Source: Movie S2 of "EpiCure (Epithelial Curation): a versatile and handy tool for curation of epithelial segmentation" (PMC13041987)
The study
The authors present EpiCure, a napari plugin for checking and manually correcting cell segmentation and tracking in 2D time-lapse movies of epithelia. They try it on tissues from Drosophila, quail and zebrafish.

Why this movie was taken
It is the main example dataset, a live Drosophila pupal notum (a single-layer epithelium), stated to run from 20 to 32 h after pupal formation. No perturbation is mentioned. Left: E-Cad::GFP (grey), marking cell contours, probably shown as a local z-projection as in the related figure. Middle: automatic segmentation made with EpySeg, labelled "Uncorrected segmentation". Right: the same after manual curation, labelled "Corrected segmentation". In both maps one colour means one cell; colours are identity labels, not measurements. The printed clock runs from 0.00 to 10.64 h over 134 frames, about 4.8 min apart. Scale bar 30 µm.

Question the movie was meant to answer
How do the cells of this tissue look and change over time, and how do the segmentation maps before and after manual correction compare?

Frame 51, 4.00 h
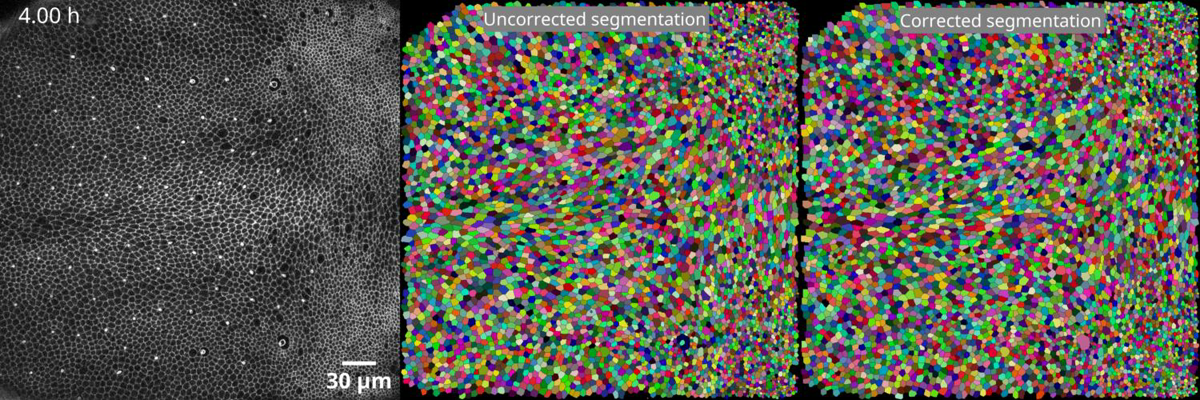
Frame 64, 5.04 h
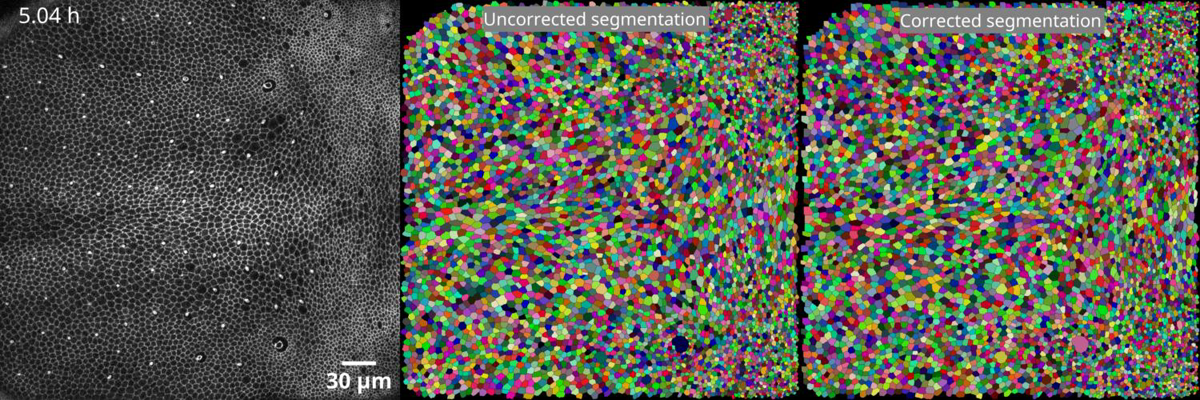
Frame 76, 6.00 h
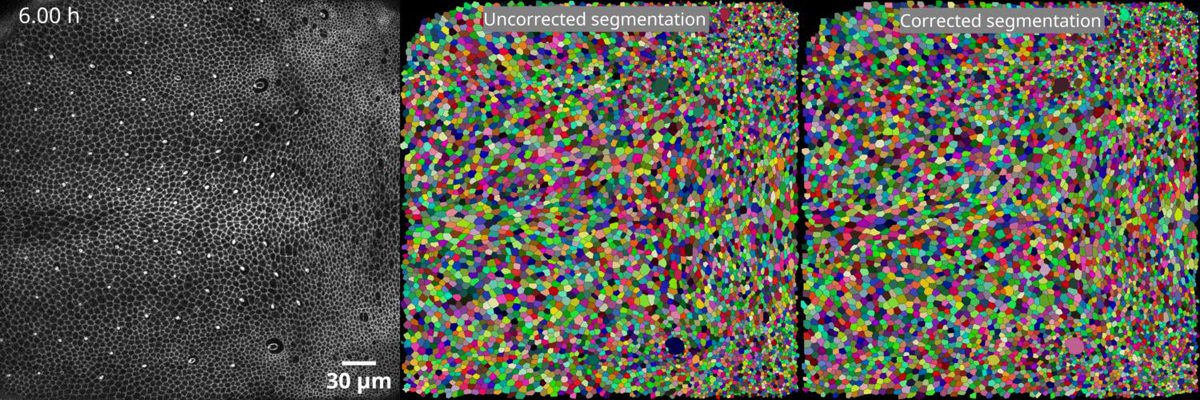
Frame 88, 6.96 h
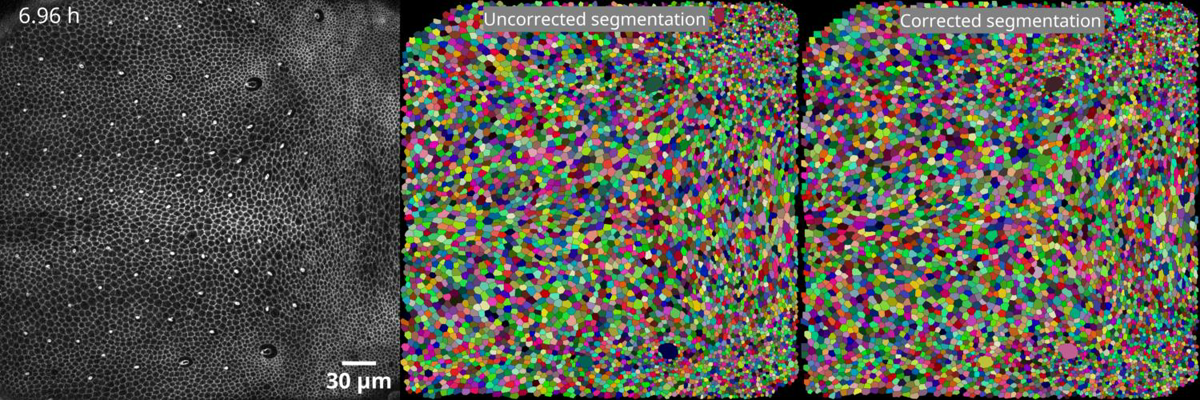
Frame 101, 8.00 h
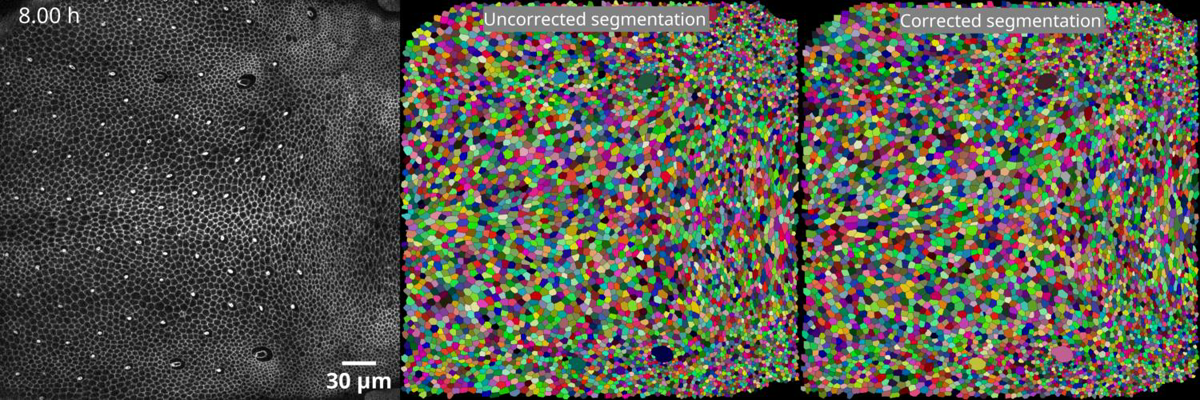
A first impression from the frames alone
Midline cells become rounder while the tissue they form lengthens. The axially stretched cells seen early lose most of their elongation by the end in the close-ups, yet the midline there lengthens by about 30% in the notes. Cell shape change alone would shorten it. Oriented division, neighbour exchange along the axis, or growth of apical area must compensate. Many labels and neighbours appear to persist, so large-scale intercalation is not obvious, which makes area growth a real alternative.

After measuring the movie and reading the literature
Fly back midline lengthens while its cells round
In one fly pupa, part of the skin along the midline of the back gets about 20% longer while its cells become rounder, and the measurements imply that cells changing neighbours, rather than cell growth or division, make up most of the difference.

Three tests that would settle the cause were not done: exchanges were not followed frame by frame, no second animal is available, and no force was measured. What follows is a strain balance from one pupa.

The first reader saw cells at the midline of the notum round up while the strip they form grew longer. That is right for the part from x110 to x240. I followed cells by combining grey outlines with the curated colours. Between 4.0 and 10.6 h, the 84 of 126 strip cells that could be followed went from a mean aspect ratio of 1.78 to 1.41; in five overlapping bands 81-89% of cells lost axial elongation. The strip lengthened by 19% at constant area, and a grey-only method gave 20%. Narrowing was 18% at the centre but changes with band placement. The quoted 30% fits only the rear part. The front-most part also rounds, but shortens by about 20%, with no sign of rearrangement. Flank cells round a little too.

Area growth, which the reader thought a real alternative, is too small here: a 16% gain is worth 0.07 of axial log strain, against 0.18 lost by rounding. Reaching the observed 0.175 needs about 0.19-0.28 from changes in cell arrangement, positive in five of five bands. The corresponding shear residual is 0.37 in the strip and 0.03-0.06 in four of four flank bands. Only about 5% of strip cells are marked to divide. Extrusion is common (24 of 126), but removing cells does not lengthen tissue. Neighbour exchange is what remains. Directly, 56 of 146 contacts between persisting cells were lost, against 14-23% in flanks. The orientation of those losses does not help, because noise and flanks lean the same way. Extrusion and exchange could not be separated. I put exchange as the main contributor at about 70%.

Four flank bands lengthen by similar amounts through nearly isotropic cell enlargement. That growing flanks stretch and squeeze the midline is my inference.

The source paper displays elongated midline cells and midline extrusions as software examples without analysing this; Figures 1 and 5 and the supplementary plots were not viewed. Guirao et al., the nearest work I opened, decomposed deformation of this tissue and report rearrangement and shape change cancelling elsewhere. What may be new is the local balance at this midline stretch and its contrast with the flanks.

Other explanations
1. Extrusion doing most of the topology work (about 15%): 24 of 126 strip cells (19%) are marked to extrude at frame 51, some possibly after this movie ends because S3 runs longer; flanks 1-3%. Net cell number falls 126 to 110. Removing cells shrinks tissue and by itself gives no positive AP strain, even if all closure were mediolateral; but extrusions also change neighbours, so the two were not separated. Selective loss of elongated cells is not the cause of rounding: the 24 marked cells and the 102 others start alike (median AR 1.78, 1.80).

2. Projection or optical change (about 7% for a substantial part of the 19%): curvature is uncorrected. It would deform cells and tissue alike, so it cannot create the residual.

3. Apical area growth alone (the reader's favoured alternative; about 4% in the strip): area grows 16%, worth +0.07 axially, against -0.18 from rounding; strip area is constant. In the flanks it is the adequate answer.

4. Oriented division (about 4%): about 5% of 126 strip cells are marked to divide later.

5. New cells entering: rejected; the same followed cells round (84 of 126).

6. Tracking bias: label tracers, tracked cells and grey-only PIV agree on AP lengthening (1.19, e^0.17, 1.20); they agree less on narrowing (0.82, e^-0.23, 0.90).

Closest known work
Nearest: PMC4811803 (Guirao et al. 2015, opened in passages). Same tissue and marker; decomposes deformation into division, rearrangement, shape change and delamination, 14-28 h APF, five hemi-nota. Reports that rearrangement and shape change can cancel (its region 1, 23-26 h) and that delaminations contribute negligibly to convergent extension. So method and principle are known. Left as possibly new: the balance at this midline stretch at about 24-31 h APF, and its contrast with the flanks. Its maps could not be viewed and may already contain part of it.

PMC5703647 (Curran et al. 2017, opened in passages): neighbour exchange and ordering in the notum outside the midline, without large tissue shape change; recalls an earlier proposal that neighbour exchange acts in midline delamination (Marinari 2012, not opened).

PMC12992536 (2026, opened in passages): midline compression and cell elimination; no strain balance in passages read.

PMC13687027 (2026, opened in passages): notum caspase and death; eccentricity predicts death poorly, in line with rival 1.

PMC10681125 (Cachoux 2023): not available.

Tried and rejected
Multiprocess segmentation failed silently twice and was redone serially. Grey-only watershed over-segmented, so segments of the same curated colour were merged. Dot tracking kept 115 of 409 detections and is used only for sign. PIV windows (29 px, about 25 um) smear the narrowing. Orientation of lost contacts was rejected as a decisive test because noise shows the same bias. 4 of the 24 cells marked to extrude were still followed at frame 134: later extrusion or tracking error, not resolved. The idea that the whole anterior midline lengthens was rejected (front strip shortens).

